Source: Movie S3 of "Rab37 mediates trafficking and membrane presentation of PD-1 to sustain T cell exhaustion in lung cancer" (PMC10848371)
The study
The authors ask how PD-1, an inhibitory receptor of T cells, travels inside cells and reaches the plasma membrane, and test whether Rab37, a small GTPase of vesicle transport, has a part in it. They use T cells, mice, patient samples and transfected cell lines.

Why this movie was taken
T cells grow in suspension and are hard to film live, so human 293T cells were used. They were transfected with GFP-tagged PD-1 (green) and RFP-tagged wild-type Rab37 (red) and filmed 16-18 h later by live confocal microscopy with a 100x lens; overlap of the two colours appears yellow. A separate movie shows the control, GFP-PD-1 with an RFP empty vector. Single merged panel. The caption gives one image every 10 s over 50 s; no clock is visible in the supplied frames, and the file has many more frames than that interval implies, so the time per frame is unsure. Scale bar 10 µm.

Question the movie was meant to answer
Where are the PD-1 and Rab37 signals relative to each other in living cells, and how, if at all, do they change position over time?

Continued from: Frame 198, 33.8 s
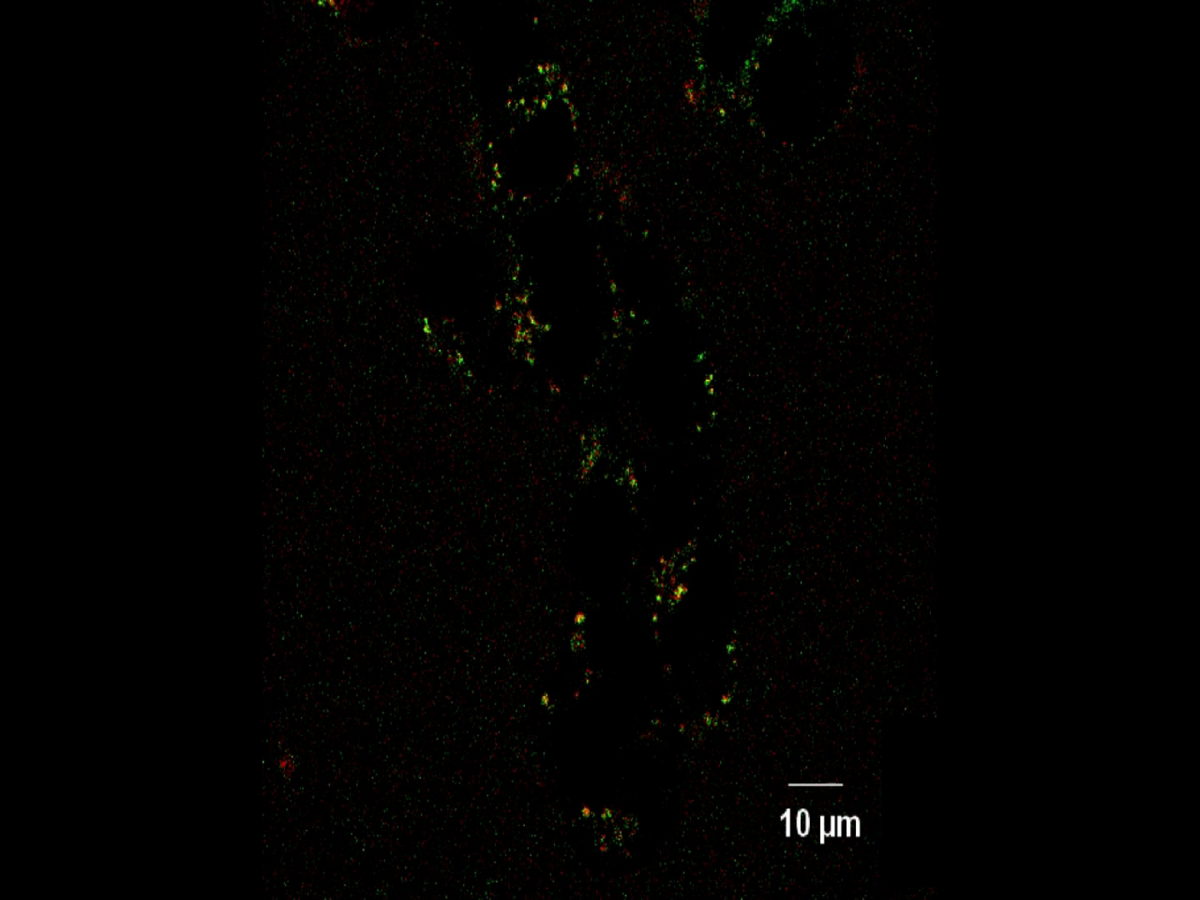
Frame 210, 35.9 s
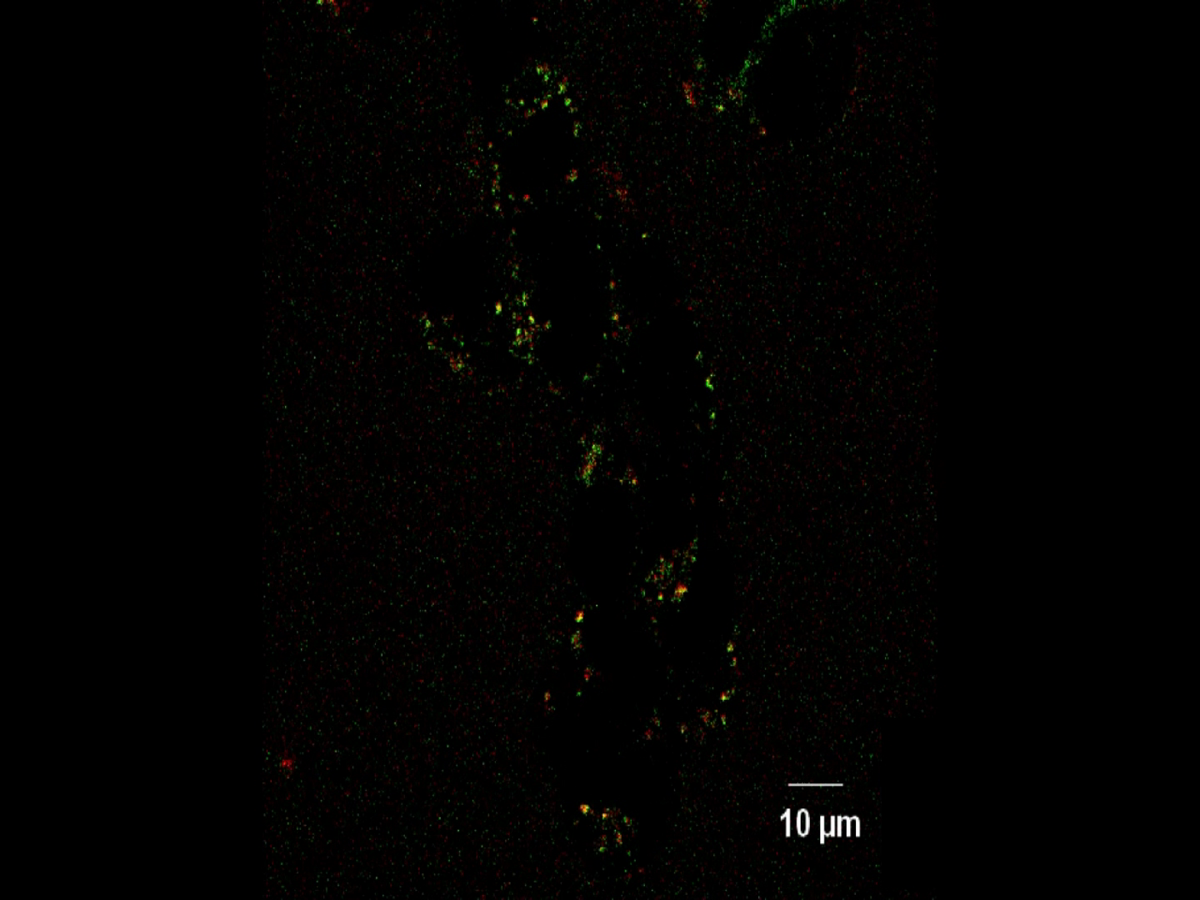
The PD-1 and Rab37 carriers stay at their sites while several change composition, mostly toward shared signal. Facing the large oval, a PD-1-rich spot on the border of the smaller unlabelled area becomes mixed, so Rab37's recent fading there was temporary. The Rab37-rich punctum outside the large mixed cluster also becomes mixed, mainly by gaining PD-1, and Rab37 grows stronger in two spots along the oval's far side. By contrast, the cluster itself turns more PD-1-rich late on, reversing its recent Rab37 gain. Carriers meeting or Rab37 cycling on and off membranes could do this, as could vesicles exchanging through the focal plane.

The switches are gradual and fall at slightly different moments within about two seconds of playback, and some sites gain Rab37 while others gain PD-1. That looks like independent local exchange and gives no sign of coordinated trafficking.

On the outer border, the fixed punctum becomes PD-1-rich again. In the neighbouring cell, the PD-1 line looks narrower and a mixed spot appears on the border below it, without visible arrival or fusion.

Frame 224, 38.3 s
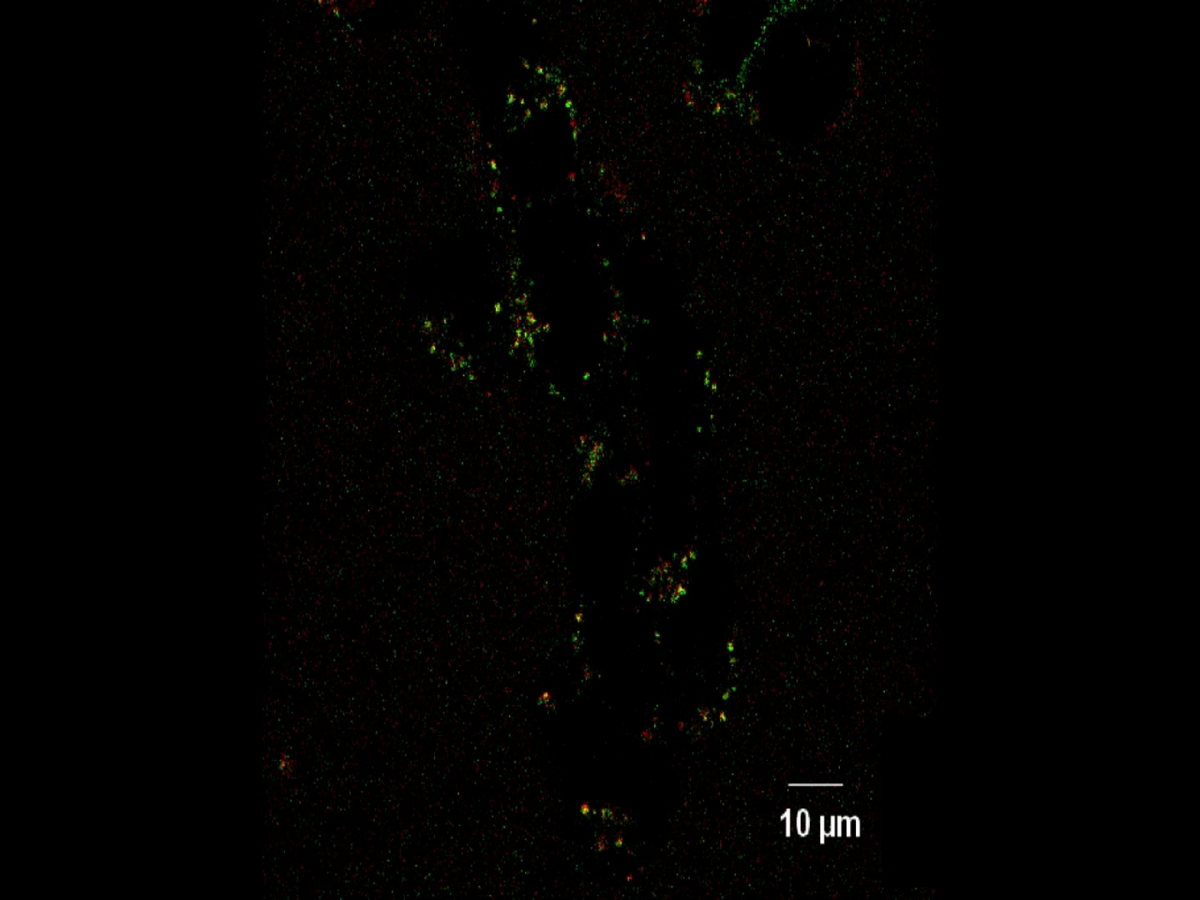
The PD-1 and Rab37 carriers stay at their sites, but the recent shift toward shared signal reverses at several of them. Facing the large oval, the mixed spot on the border of the smaller unlabelled area loses most of its PD-1 signal late and ends Rab37-rich, while a mixed punctum brightens on the opposite flank. Along the oval's far side, the upper mixed spot fades late, leaving weaker puncta. PD-1-rich puncta refill the lower-edge arc from about midway and remain. With no visible path between these sites, local carrier exchange or focal drift explains this better than movement across the cell.

The large mixed cluster persists. Further down, the mixed body in the lower cluster ends more PD-1-rich, so partnership with Rab37 again looks changeable at a fixed site.

In the neighbouring cell, the Rab37-rich patch weakens beside scattered PD-1 puncta, and the mixed border spot disappears. The PD-1 line gains no clear signal, so that loss isn't evidence of fusion with the surface.

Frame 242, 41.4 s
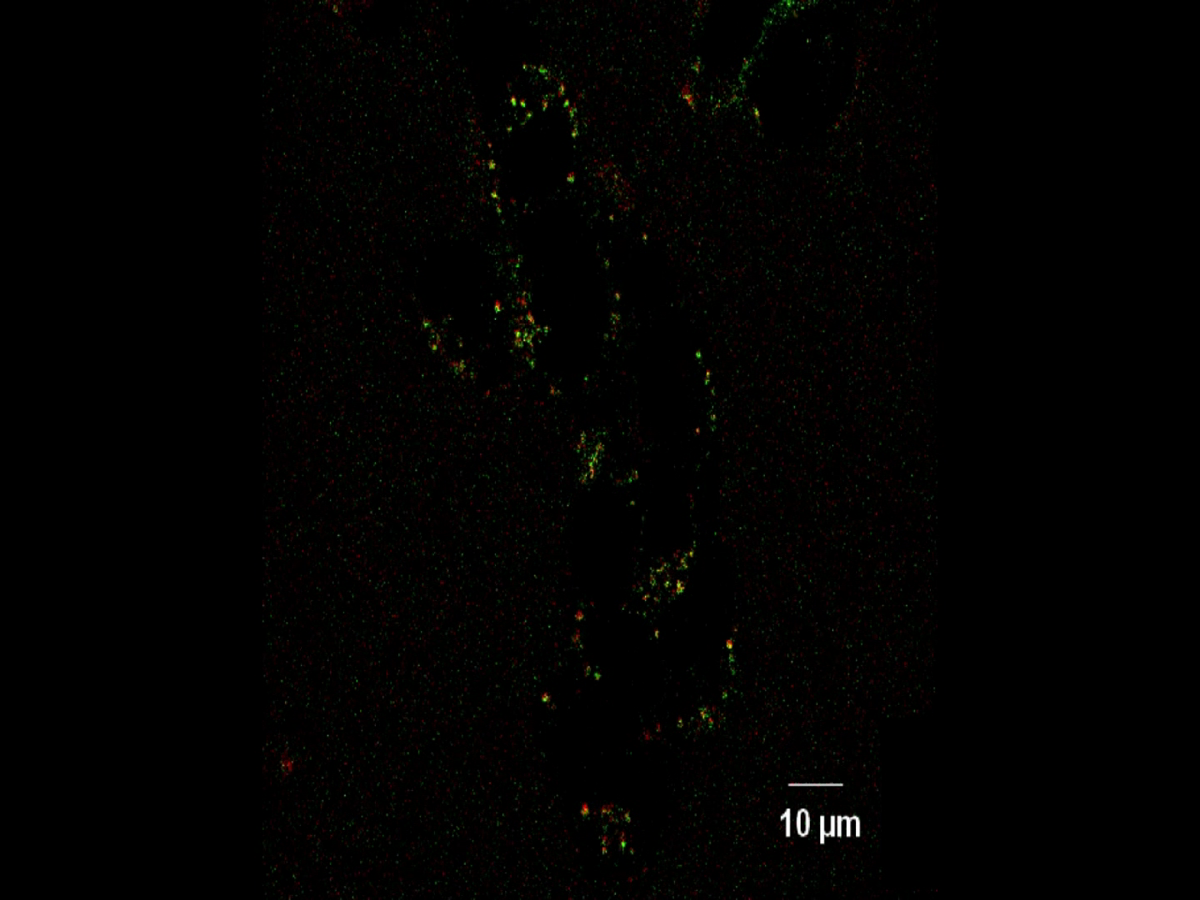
The PD-1 and Rab37 carriers stay at their sites, and the mix again shifts in different directions from place to place. Facing the large oval, the Rab37-rich spot on the border of the smaller unlabelled area persists, then gains PD-1 signal past midway and ends mixed. Its position barely changes through these repeated switches, which suggests a fixed docking or meeting site where PD-1 and Rab37 carriers exchange, although vesicles turning or shifting in focus would look alike. The punctum outside the large mixed cluster goes the other way late on, from PD-1-rich to Rab37-rich, and Rab37 also rises in a punctum at the side of the lower cell group. The lower-edge arc thins again.

In the neighbouring cell, a mixed spot reappears on the border from about midway and holds, so its earlier loss was temporary. The Rab37-rich patch becomes more compact while the lower PD-1 line turns more diffuse. No carrier is seen arriving or fusing, so surface delivery remains unshown.

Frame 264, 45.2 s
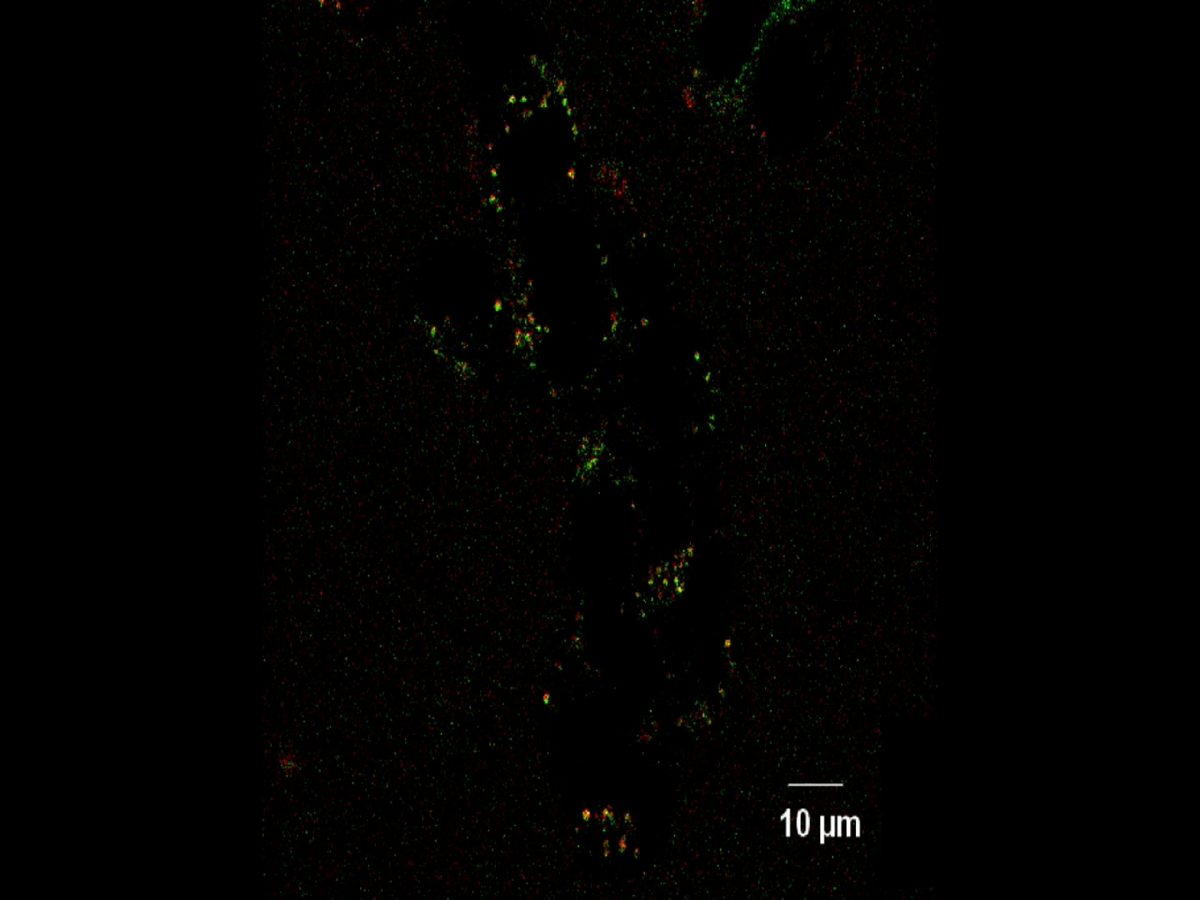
The PD-1 and Rab37 carriers stay at their sites, and the partnership lasts longer at one of them. Facing the large oval, the spot on the border of the smaller unlabelled area keeps both signals throughout and ends brighter, as expected if carriers repeatedly meet or dock there, though this can't show fusion.

Elsewhere the mix shifts in opposite directions. From about midway, the punctum outside the large mixed cluster regains PD-1 and the puncta beyond it lose Rab37, while Rab37 becomes more prominent in the group near the bottom. A uniform change in Rab37 brightness can't explain both; local recruitment and release, vesicle exchange or a tilted focal shift could.

Between the oval's far side and the outer border, a mixed punctum appears late and holds, near where one came and went before. It doesn't visibly cross outward, so a recurrent stopping site or focal entry fits better. In the neighbouring cell, the mixed border spot fades again while the PD-1 line shows no clear gain, leaving surface delivery unshown.

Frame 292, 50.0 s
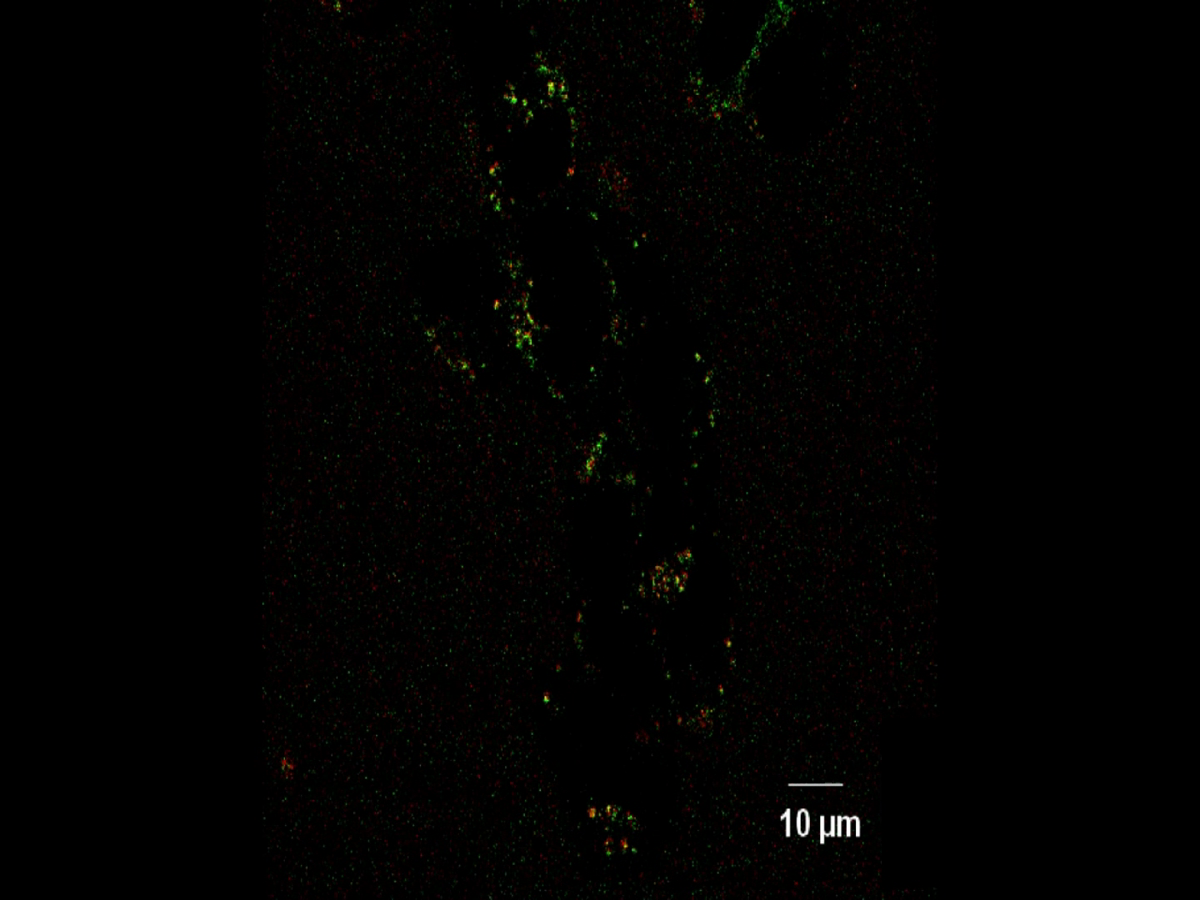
The PD-1 and Rab37 carriers end the movie at their familiar sites, still partnering changeably. Facing the large oval, the spot on the border of the smaller unlabelled area stays mixed at first, then dims from about midway and ends Rab37-rich, so its longer partnership was also reversible. On that area's upper border, mixed puncta brighten and crowd together late on, perhaps by clustering or focal entry. The punctum between the oval's far side and the outer border fades by midway without crossing, while the large mixed cluster persists.

In the neighbouring cell, the Rab37-rich patch weakens and small puncta line the border below the PD-1 line. They could be carriers near a surface, but none visibly arrives or fuses, and the line gains no clear signal.

Overall, the movie supports partial, recurring co-residence of PD-1 and Rab37 in puncta that mostly stay within a micrometre of their sites, with local exchange. Many mixed puncta do shift with both signals moving together, usually by less than a micrometre and at most about 3 µm, partly as cell edges move. I find no net movement toward the clump's edge and no fusion. Nor does the movie show that Rab37 drives transport, which would need loss of Rab37 and a membrane marker.

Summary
These 293T cells hold tagged PD-1, a membrane-spanning receptor, and Rab37, a small GTPase, mainly in puncta that are probably vesicles and endosomes. In general, Rabs bind vesicle membranes in their GTP form and recruit the machinery that moves and docks them. In macrophages, Rab37 helps bring another receptor, ST2L, to the surface in a GTP-dependent way [PMC11111460].

From 0 to 50 s (playback time; true timing uncertain), the larger compartments kept their sites, notably the mixed cluster beside the large oval. Around them, small carriers regrouped: a file lined the oval's far side at 11.3 s, and separate mixed puncta bordered the smaller unlabelled area at 22.2 s. The PD-1/Rab37 mix changed reversibly, best seen at the spot facing the oval, which was mixed at 35.9 s, Rab37-rich at about 39 s and mixed again at 41.4 s. Carrier exchange or Rab37 cycling could cause this, as could vesicles passing through focus. Puncta on the clump's outer border were most distinct at about 18-24 s. Some slid 1-2 µm along that border, but none visibly fused. Lower down, the clump's edge drew in by roughly 1-3 µm and its puncta moved with it.

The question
The movie answers this partly. PD-1 and Rab37 share many puncta throughout: about half of PD-1 puncta have a Rab37 punctum within 0.65 µm, against under a tenth when one channel is offset. Some structures stay PD-1-rich or Rab37-rich, so overlap is partial. It doesn't prove binding or a shared vesicle, and it isn't specific to Rab37: in the empty-vector movie, bright PD-1 puncta also give signal in the RFP channel, even in a cell with almost no diffuse RFP. Relative to PD-1, that signal is about half as strong there as here (median 0.47 against 0.88), though the display settings may differ. Bleed-through, autofluorescence or RFP collected in lysosomes could produce it.

On movement, where both signals could be followed they shifted together, including in Rab37-rich puncta where bleed-through from PD-1 is less likely to explain it. The moves were small, typically about 0.6 µm net and at most about 3 µm, with no net drift toward the clump's edge (about as many puncta moved outward as inward by more than 1 µm). So the movie shows local joint movement and changing overlap. It doesn't show directed delivery to the plasma membrane or a causal role for Rab37. Those need a membrane marker, loss of Rab37 and matched imaging of the empty-vector control.

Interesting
1. PD-1 and Rab37 repeatedly meet and part at the spot facing the oval (16.0-50.0 s). This may be a docking site where carriers exchange. Confidence is low to moderate, because focal change could mimic it. Fast, simultaneous two-channel volume imaging with GTP-locked and GDP-locked Rab37 would test it.

2. The neighbouring cell's PD-1 line runs between two unlabelled cell bodies and stays poor in Rab37. Its PD-1 signal rose by about a quarter from 7.4 to 22.2 s, although no carrier was seen joining it. PD-1 may be accumulating at a cell contact where Rab37 has left or never joined, but a shift in focus could also brighten it. I am confident of the Rab37-poor signal, less so of the location. A membrane dye, surface antibody against PD-1 and an endoplasmic reticulum marker would separate the options.

3. On the outer border, a mixed punctum slid about 1.5 µm along the edge at about 31-34 s, gaining PD-1 and losing Rab37 before it settled. It may be a carrier shedding Rab37 as it docks, or two vesicles swapping places. Confidence is low. TIRF imaging with pH-sensitive PD-1 would reveal fusion; endosome markers would identify the compartment.

